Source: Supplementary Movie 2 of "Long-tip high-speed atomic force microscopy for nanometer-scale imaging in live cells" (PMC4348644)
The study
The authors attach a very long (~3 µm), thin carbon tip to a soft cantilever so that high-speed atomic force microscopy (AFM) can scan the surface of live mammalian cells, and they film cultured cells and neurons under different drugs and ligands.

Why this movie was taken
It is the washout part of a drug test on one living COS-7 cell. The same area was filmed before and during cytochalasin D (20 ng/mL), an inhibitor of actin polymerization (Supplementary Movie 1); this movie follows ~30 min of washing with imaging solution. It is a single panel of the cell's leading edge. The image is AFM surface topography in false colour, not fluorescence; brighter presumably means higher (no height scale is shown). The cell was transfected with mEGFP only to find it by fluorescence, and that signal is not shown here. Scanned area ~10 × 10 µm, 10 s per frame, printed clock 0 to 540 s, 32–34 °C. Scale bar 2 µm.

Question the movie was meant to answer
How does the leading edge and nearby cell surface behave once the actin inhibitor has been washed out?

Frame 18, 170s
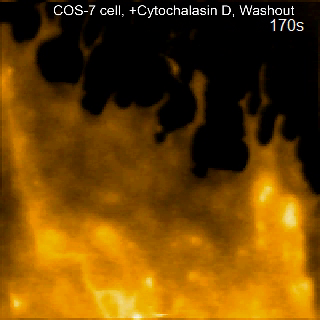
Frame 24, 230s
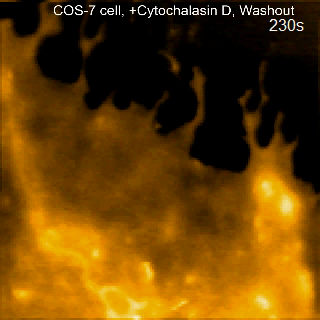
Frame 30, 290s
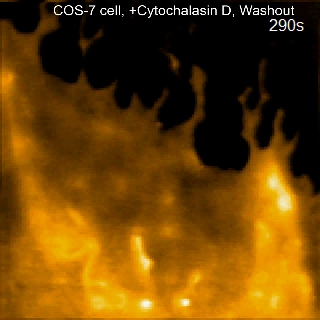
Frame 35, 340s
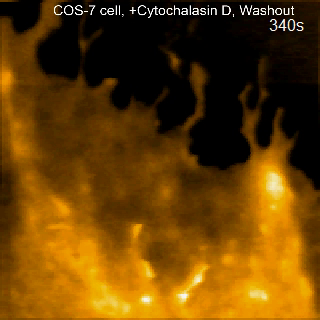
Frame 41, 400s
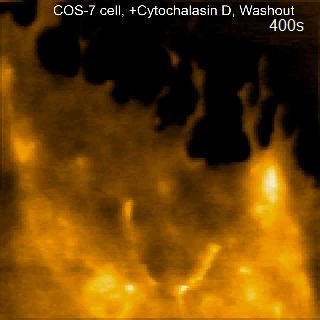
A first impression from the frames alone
Three rods leave one small deep region in turn, and two of them move edgeward after thinning and parting from a stub. Seen: a compact spot appears by about 150 s and becomes the first rod. A second rod forms close to it by about 310-320 s, and a third grows after 490 s from the stub the second left behind. The first rod thins in its middle from about 340 s, its front piece moves off toward the edge and its rear piece fades. The second repeats this around 450 s. Fronts advance at roughly 10-30 nm/s, although part of the total path is edgeward field drift. Known: mitochondria thin, divide and can have tubules pulled out by kinesin. Inference: one parent organelle may be repeatedly tubulated or divided, with the pieces exported toward the edge, and seen label-free through the membrane. The repeated thin, part and depart sequence from one site is more specific than general organelle motion. Actin bundles or comets reassembling at cytochalasin-made actin foci remain an alternative.

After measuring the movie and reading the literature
Surface rods grow, thin and creep edgeward
On one living cell, three thin raised rods grow and two of them thin in the middle while their fronts creep toward the cell edge; a similar rod appears in the same cell before the drug and none was seen growing while actin was blocked, so they are more likely the actin-dependent protrusions the authors marked than exported pieces of an organelle, although nothing was labelled.

The tests that would settle what these rods are (actin and organelle labels, nocodazole, trace and retrace heights) cannot be run on this film. What follows is one cell.

Three raised rods lengthen toward the edge after cytochalasin D is washed out. Scanner drift does not explain them. Rod 1 starts as a dot at 150 s and its front advances at 8-12.5 nm/s to the end. From about 300-310 s its middle loses height; the front goes on and the rear piece slips back and fades. Rod 2, visible from about 200-240 s, does likewise near 450 s. So 2 of 3 rods show a gap. Rod 3 is continuous with rod 2's bright foot.

Two parts of the claim weaken. Rods 1 and 2 have roots about 1.4 um apart, so there is no single source for all three. A gap in height is not proof of separation: a low ridge may remain, and the null is too high to decide.

The organelle reading was checked against Movie 1, the same cell. Before the drug, one rod followed at frames 46-66 grows from a bright foot, thins and leaves a stub. Its front then stalls and fades, so the departure does not repeat. Under cytochalasin no growing rod was seen. Away from the left ridge a detector finds 190 objects in 90 control frames, 5 in 90 drug frames and 34 in 55 washout frames. Without that limit, chosen after looking, it finds 319, 89 and 85, so the drug-washout contrast is weaker. Early washout frames also have few. The pattern favours actin-dependent protrusions, as do hooked fronts and scan-line streaks that suggest flexible objects nudged by the tip (inference). A bundle beneath the membrane, tip dragging, and mitochondrial tubulation, known in COS-7, remain possible.

The authors had already put yellow arrows on rods 1 and 2 in Figure 2f, as moving protrusions, and wrote that the dynamics need actin polymerization. Their panels end near the onset of thinning (inference). The nearest paper opened is therefore the source itself. Live-cell AFM and SICM have seen rod-like and moving surface protrusions elsewhere.

What is left as new is small: the gap with a front moving on in 2 of 3 rods, and one rod from a stub. Cause is untested. A second cell filmed with an F-actin label would show whether it is more than a detail.

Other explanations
1. Actin bundle or comet-like assembly under the membrane, about 15%. For: bright front with fading tail at frames 42-50; fits the drug pattern. Against: no leading particle seen. Height alone cannot separate it from the best explanation.
2. Mitochondrion or other organelle tubulated or divided (first reader), about 10%. For: thinning and a gap resemble dynamic tubulation filmed in COS-7 (PMC7478960). Against: no growing rod seen under cytochalasin, apparent tip deflection, separate roots of rods 1 and 2. Untested by label or nocodazole, so not excluded.
3. Scanning tip dragging a loose object or protrusion, about 10%. For: flat fronts, streaks, all 3 fronts move the same way; scan direction unknown. Against: steady advance for 380 s, diverging paths, rear piece of rod 1 moving back. It probably distorts shapes whatever the rods are.

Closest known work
Nearest: PMC4348644 (source, opened): the same rods 1 and 2, called moving protrusions. Left as new: 2 of 3 rods thin to a gap with the front moving on, and 1 rod grows from a stub.
PMC5054848 (opened): live-cell AFM sees microvilli as filaments pressed down by the tip, about 1 um by 200 nm. Same: rod look and tip effect. Differs: kidney cells, no growth or gap reported in the passages read.
PMC7961864 (opened): SICM of living osteoblasts, thin flexible dorsal ruffles 100-300 nm high; cites microvilli moved up to 100 nm/s on A431 cells. Differs: 68 min per image, no rod sequence.
PMC7478960 (opened): KIF5B-driven mitochondrial tubulation in COS-7. Same: thin tubule drawn from a parent. Differs: labelled mitochondria.
PMC2518865 (opened): virus transport on HeLa actin protrusions slows with cytochalasin D, not nocodazole. Differs: rearward cargo, not rods.
PMC10998583, PMC8042924: openings only.

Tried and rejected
Hessian ridge detector missed visible rods: not used. Tip trackers for rod 3 and early rod 2 wandered: replaced by kymographs. The deep bright spot reverses direction: not a drift mark. Left-top registration box gave inconsistent shifts: not used. No repeated frames; larger changes at frames 16-18 and 48-50. Heights in nm not given: Figure 2 has a 200 nm bar but the movie scale is unstated. Rearward actin flow in this cell was not measured, so no claim is made about motion against it.

